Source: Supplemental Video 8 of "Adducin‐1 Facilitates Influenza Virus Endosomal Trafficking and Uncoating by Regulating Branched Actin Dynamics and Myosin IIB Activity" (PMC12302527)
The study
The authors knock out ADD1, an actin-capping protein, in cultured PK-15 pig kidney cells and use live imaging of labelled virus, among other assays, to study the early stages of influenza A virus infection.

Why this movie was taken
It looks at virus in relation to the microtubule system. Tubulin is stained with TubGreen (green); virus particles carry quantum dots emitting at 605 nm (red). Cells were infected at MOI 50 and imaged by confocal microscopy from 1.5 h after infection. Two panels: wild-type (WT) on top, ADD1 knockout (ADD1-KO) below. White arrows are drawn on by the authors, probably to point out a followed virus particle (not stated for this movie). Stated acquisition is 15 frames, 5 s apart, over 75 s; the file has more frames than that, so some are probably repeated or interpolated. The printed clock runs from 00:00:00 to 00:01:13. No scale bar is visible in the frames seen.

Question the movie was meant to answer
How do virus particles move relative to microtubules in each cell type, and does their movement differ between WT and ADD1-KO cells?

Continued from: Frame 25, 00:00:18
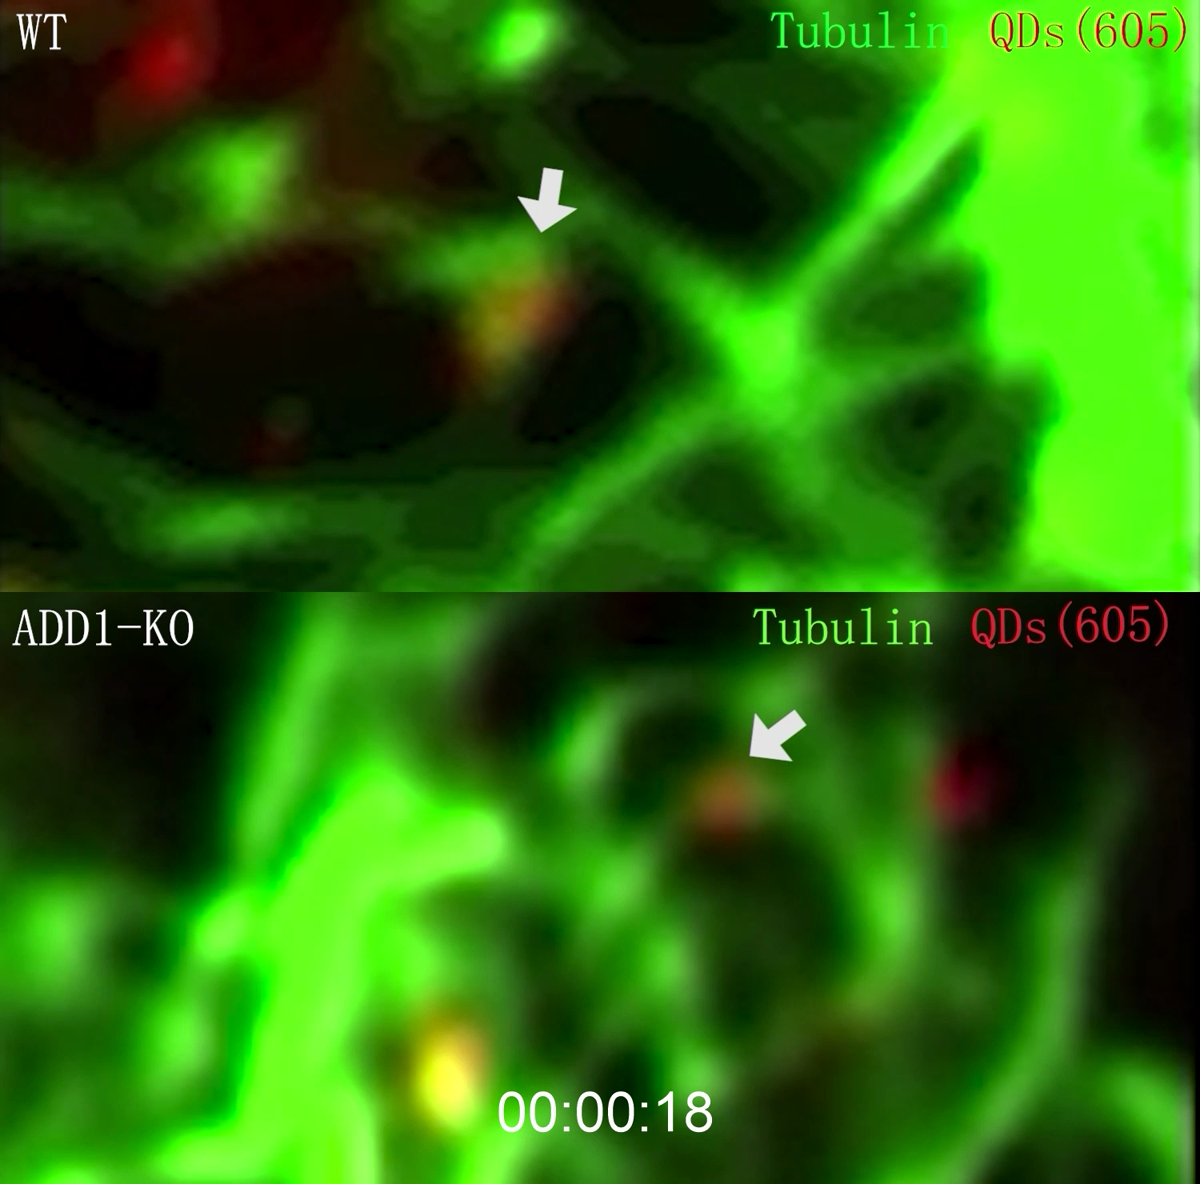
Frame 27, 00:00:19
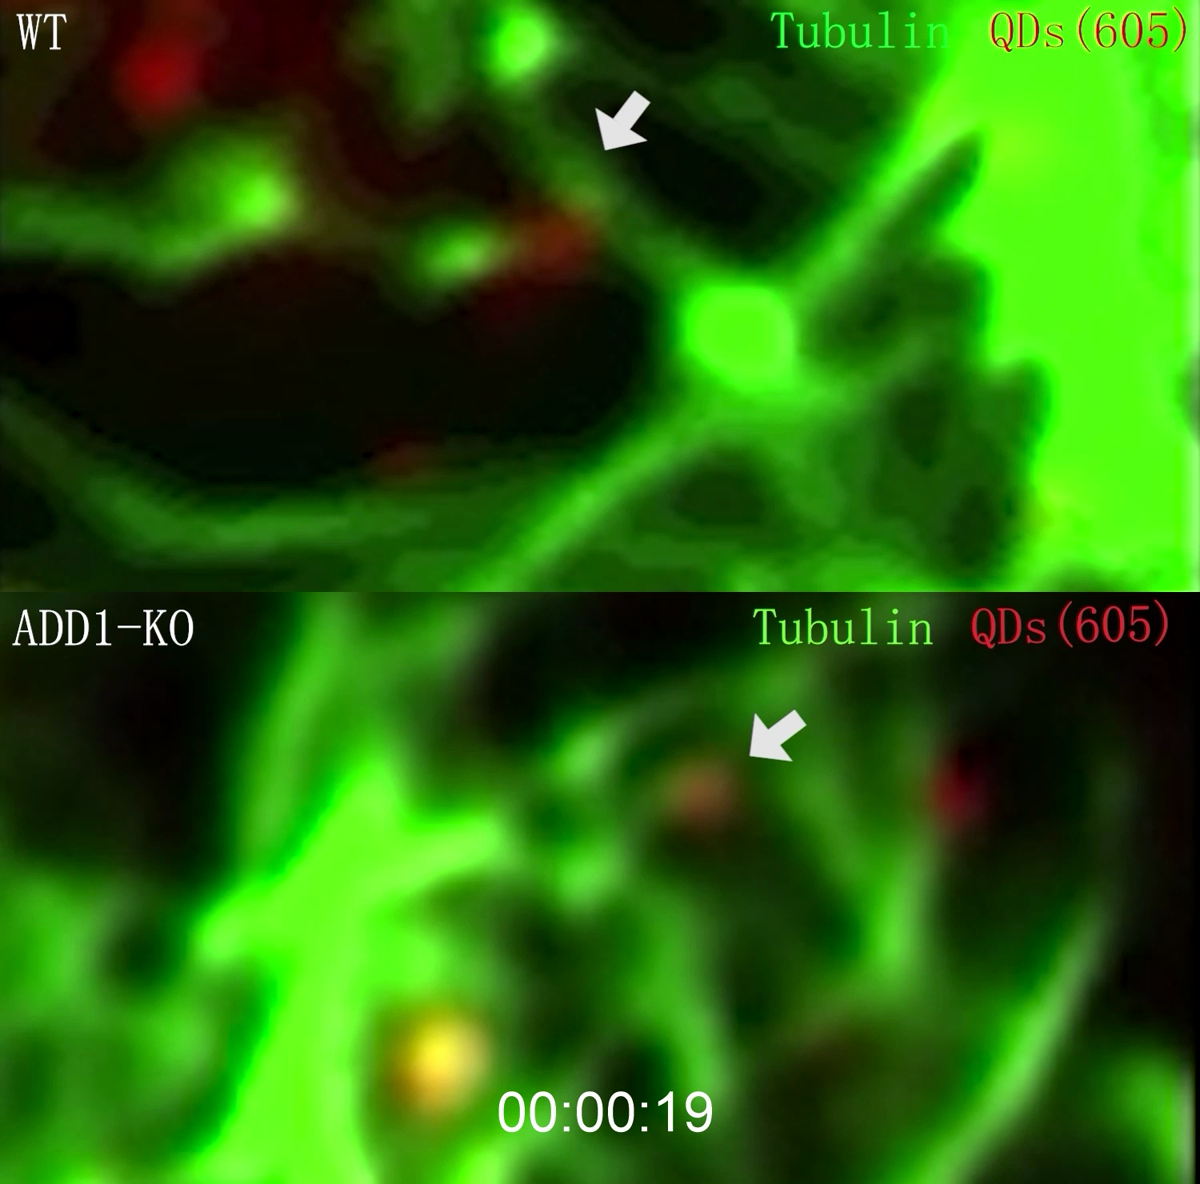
In the WT cell, the arrowed virus may be switching microtubules. It parts from the tubulin it had overlapped, which shrinks to a separate spot behind it, and now abuts the long microtubule bundle that runs to the junction beside the dense region. This weakens the idea that the old segment was simply carrying it. The step, about one virus-spot width, is largely sideways and brings the virus only slightly closer to the dense region, so capture by a new track, tethered diffusion or a short motor step all fit, and attachment is unproven. Ahead of it, the junction swells into a bright, compact node, so tubulin has gathered or come into focus where the tracks cross. A fainter WT particle seems to shift along the lower bundle toward the junction, unless a different one came into focus, while the bright particle far from the dense region barely moves.

In the ADD1-KO cell, the arrowed virus dims and takes a second step running toward the dense bundle, about half a spot width, while nearby microtubules rearrange; its neighbours shift little. The WT virus moves farther on its panel, but unknown scales and single followed particles prevent attributing that to ADD1.

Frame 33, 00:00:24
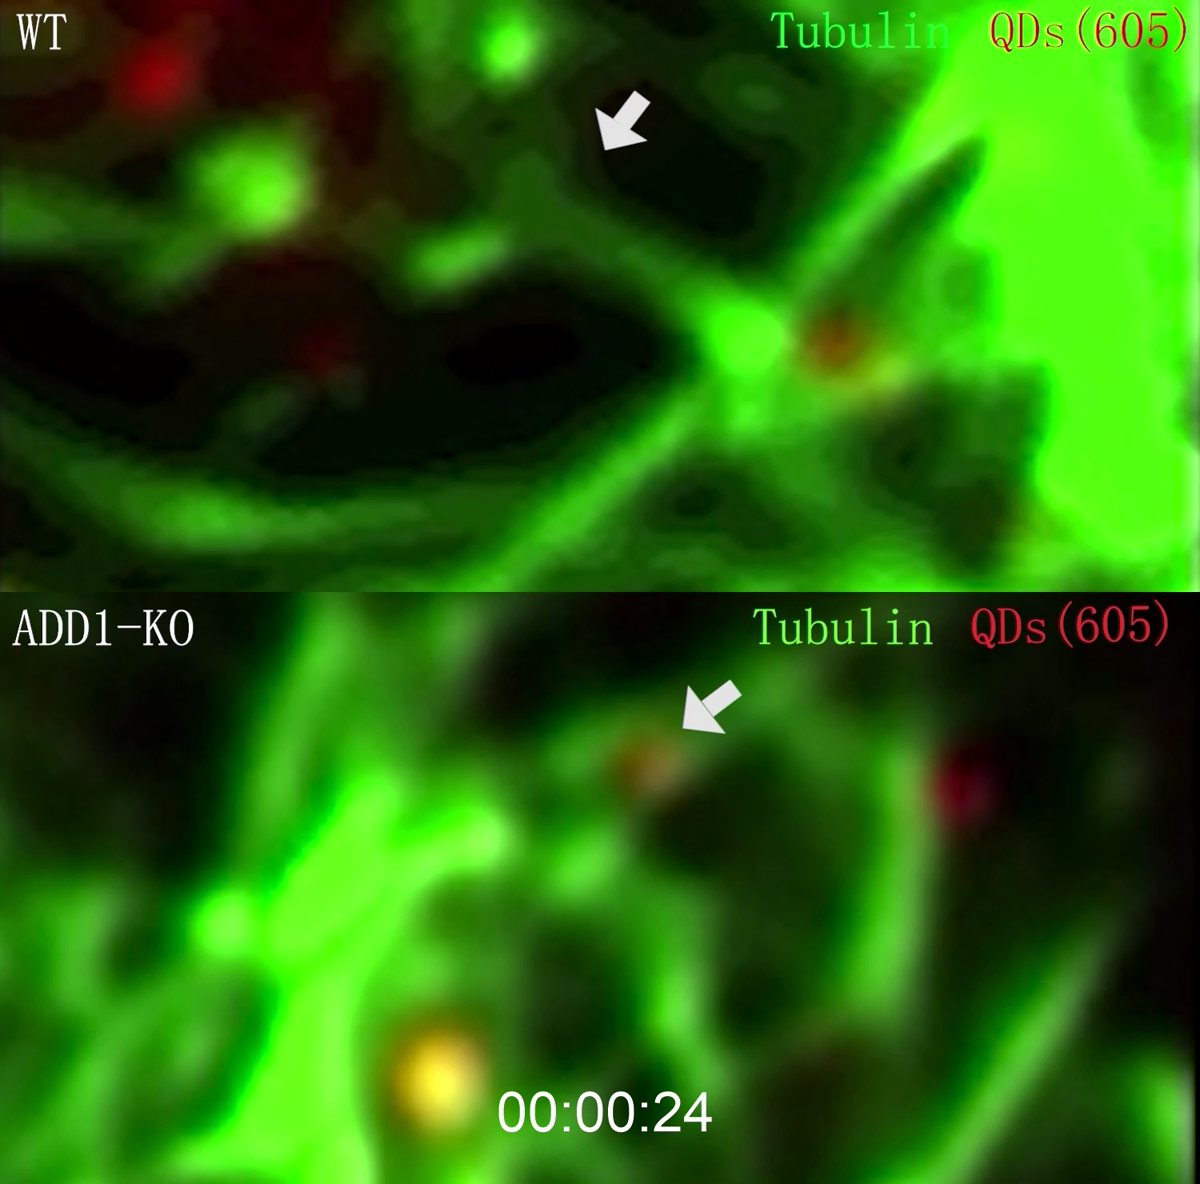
In the WT cell, the virus has probably made a fast run along the long microtubule bundle. The particle that abutted this bundle is gone from there, and a similar one now lies just past the junction, overlapping tubulin on the side facing the dense region. If it is the same virus, this step of four to five spot widths is by far its largest and continues the earlier heading, which strengthens the case for track switching followed by motor transport, perhaps by dynein. The bundle and junction stay roughly in place, although the node shrinks again, so a sliding microtubule is a weaker explanation. The path between the two images is unseen, however, and one virus could have left focus as another entered. The fainter WT particle beside the lower bundle is also gone, and a faint one now lies in the tubulin-poor gap, so particles here do move or change focus between images.

In the ADD1-KO cell, the arrowed virus makes its third step running toward the dense bundle, about as long as the one at 14 s, and now overlaps a curved tubulin strand that has itself changed shape. Its neighbours barely move. Inward movement therefore seems possible without ADD1; the WT jump is longer on its panel, but this is one particle per cell, without scale.

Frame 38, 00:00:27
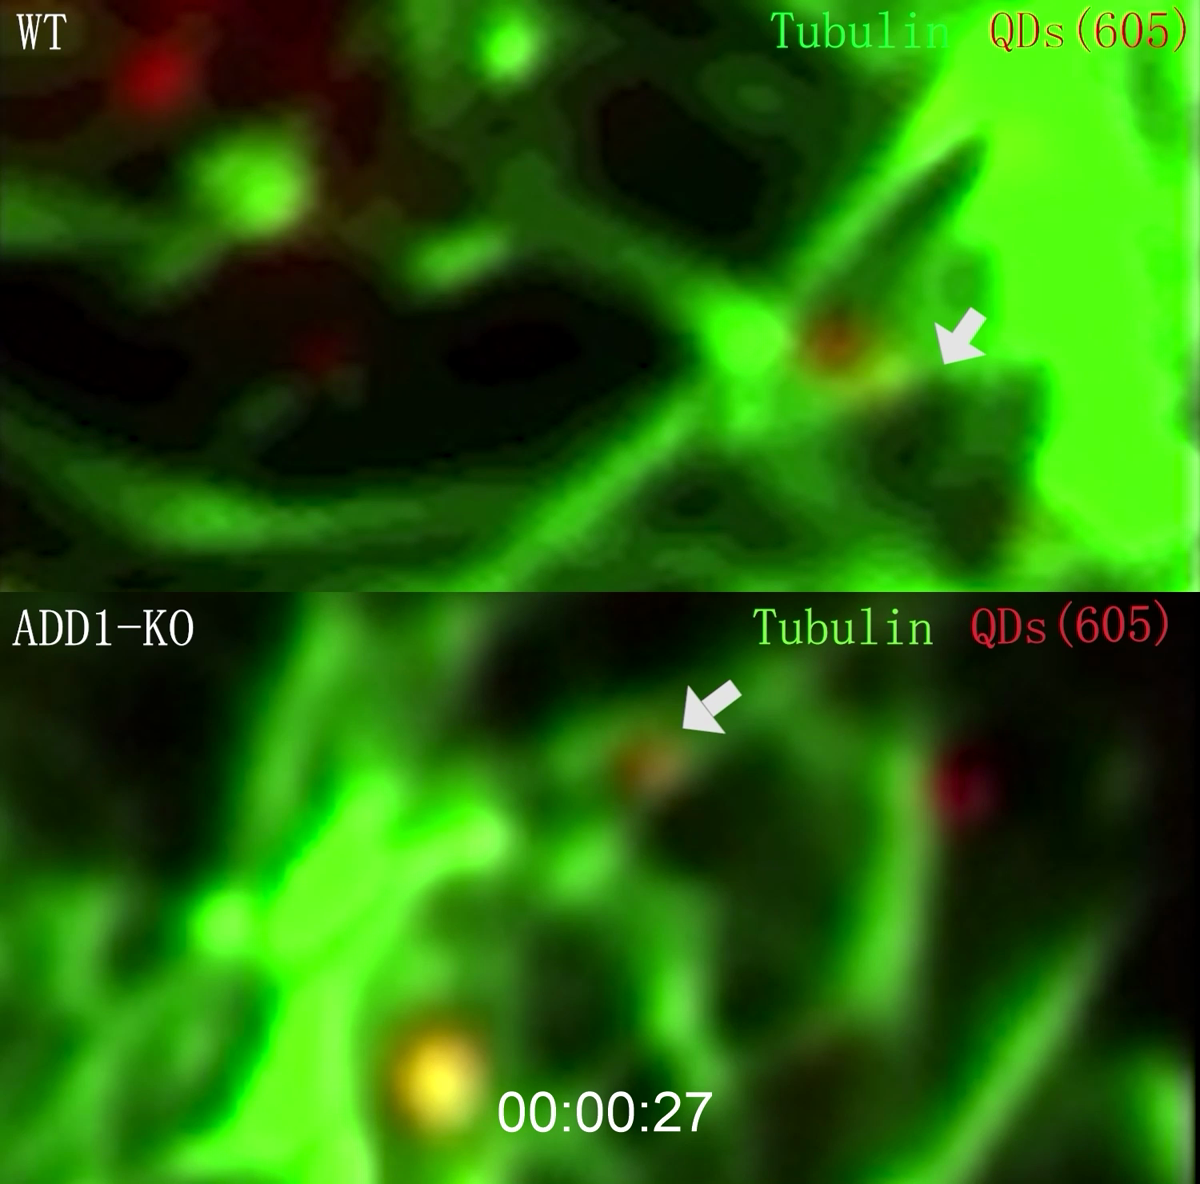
The virus does not move in either cell over these three seconds, and the microtubules keep exactly the same layout, so this is almost certainly the 24 s image repeated rather than a pause in transport. What has changed is the authors' arrow in the WT cell, which now marks the particle just past the microtubule junction. They therefore seem to treat it as the same virus that abutted the long bundle at 19 s. This supports the reading of one fast run toward the dense tubulin region, probably motor-driven, but it is their judgement rather than new evidence, because the path between the two images remains unseen.

The WT virus still overlaps tubulin on the side of the junction facing the dense region, and the arrowed ADD1-KO virus still overlaps its curved strand. Whether either continues inward, and whether losing ADD1 matters, must wait for the next true time point.

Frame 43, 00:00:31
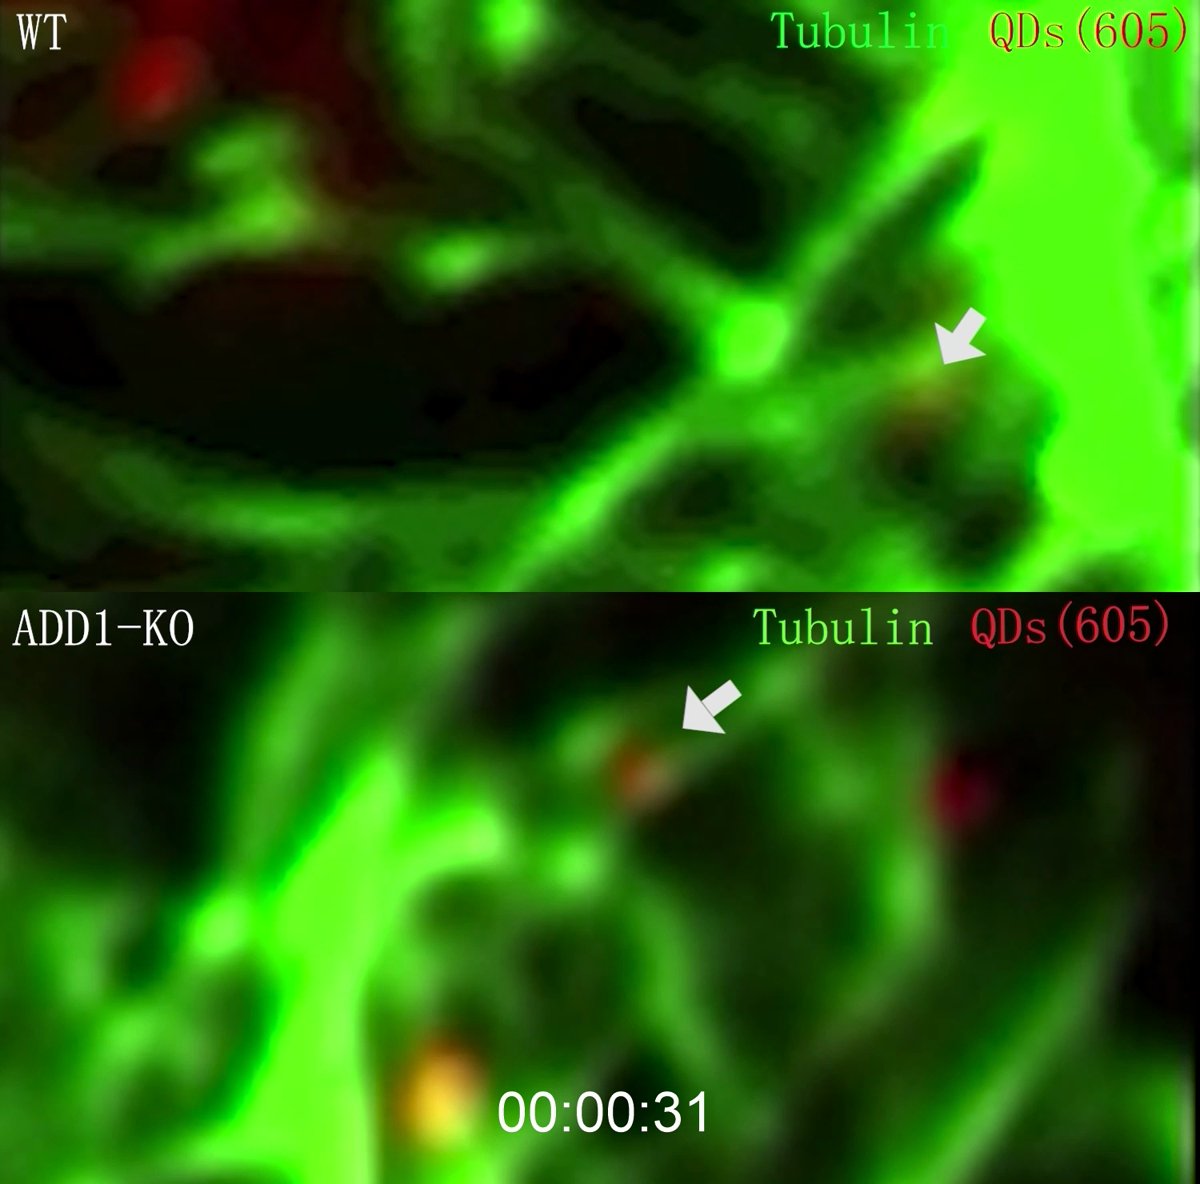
In the WT cell, the virus probably continues inward along a microtubule. The bright particle just past the junction is gone, and a dimmer signal now lies farther on, against a thin tubulin strand that runs from the junction toward the dense region. The junction itself holds its place, so motor transport along this strand, perhaps by dynein, explains the step better than the whole network shifting. The identification is weaker than before: the signal has dimmed, and a second faint patch sits on the other side of the strand. The faint particle in the tubulin-poor gap also disappears, so focus loss or blinking could be affecting several particles.

In the ADD1-KO cell, the arrowed virus edges only slightly toward the dense bundle, still on tubulin that now looks like a straighter strand. Its neighbours hardly move, although the bundle beside one of them bends and thins. Here, microtubule remodelling does not carry nearby virus far. The WT step again looks longer on its panel, but one pair of particles cannot establish an ADD1 effect.

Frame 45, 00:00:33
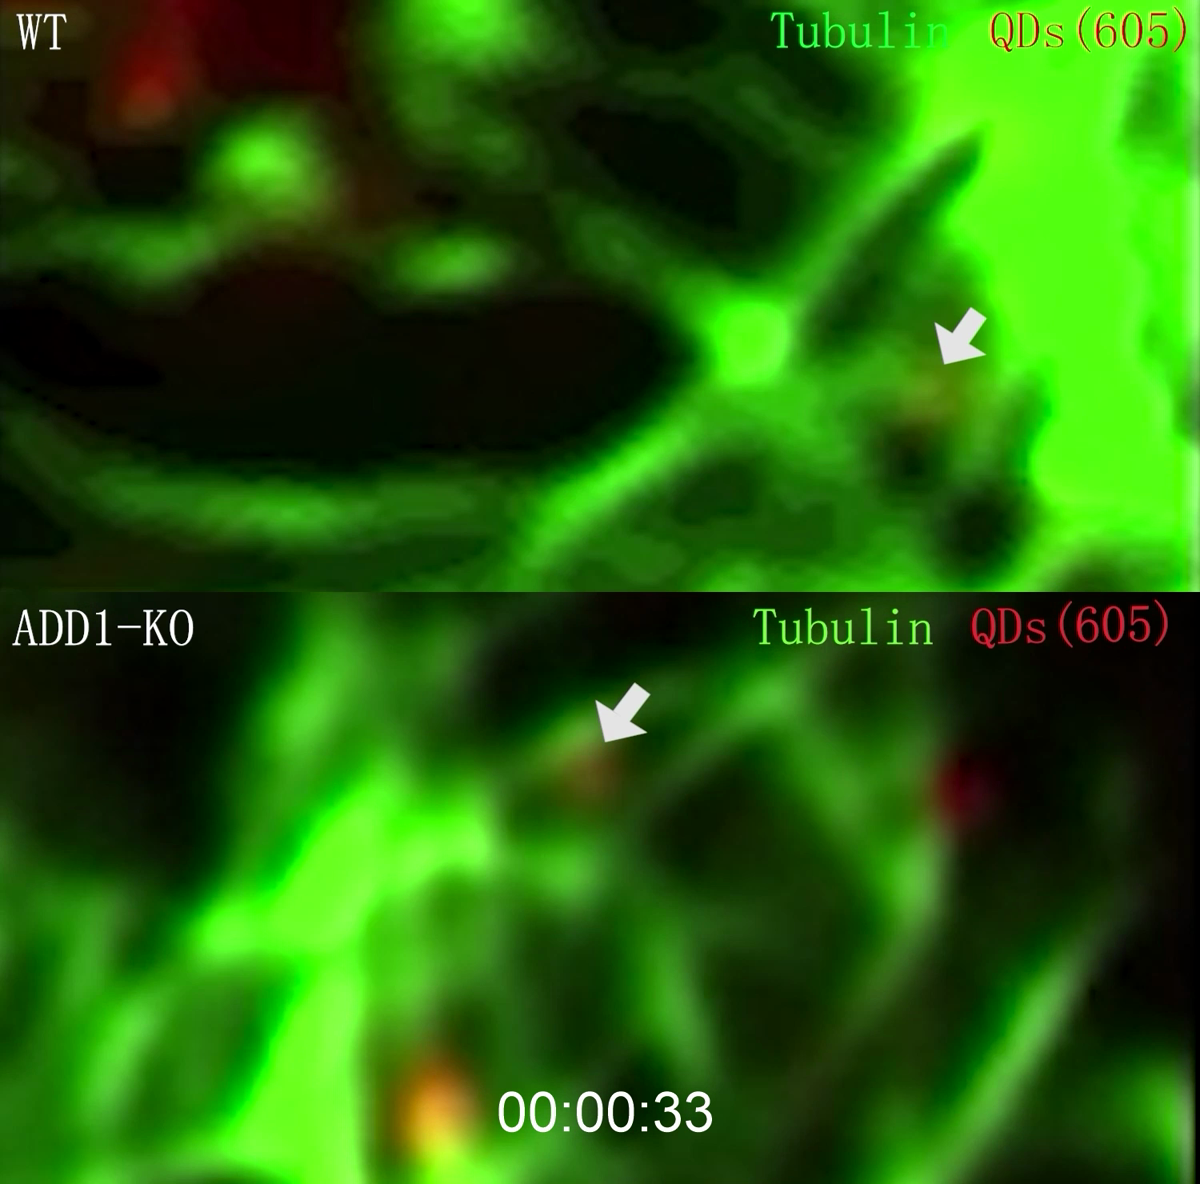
In the WT cell, the virus's inward run appears to have paused or become confined just short of the dense tubulin region. Its faint signal stays almost in place at this new time point, while the thin strand that seemed to carry it fades into diffuse tubulin. The virus may have lost its track, stayed tethered, or moved slightly out of focus; its dimming is not evidence of fusion or uncoating. The weak patch across the strand has also faded, so its identity stays uncertain.

In the ADD1-KO cell, the arrowed virus steps farther toward the dense bundle and dims, its fifth inward step in a row since 14 s. It has parted from the straight strand and now lies along another that leads to the bundle. A motor-driven switch between tracks is possible, but the strands remodelled at the same time and could have handed it over passively. The virus beside the bundle is moving too: it has crept away from the bundle's tip at each image since 19 s, most of a spot width in all, while the third particle holds still. Two viruses heading different ways rule out drift of the whole field and suggest that each follows its own track or tether. Here the ADD1-KO particle takes the clearer step, so one interval cannot rank the two cells.

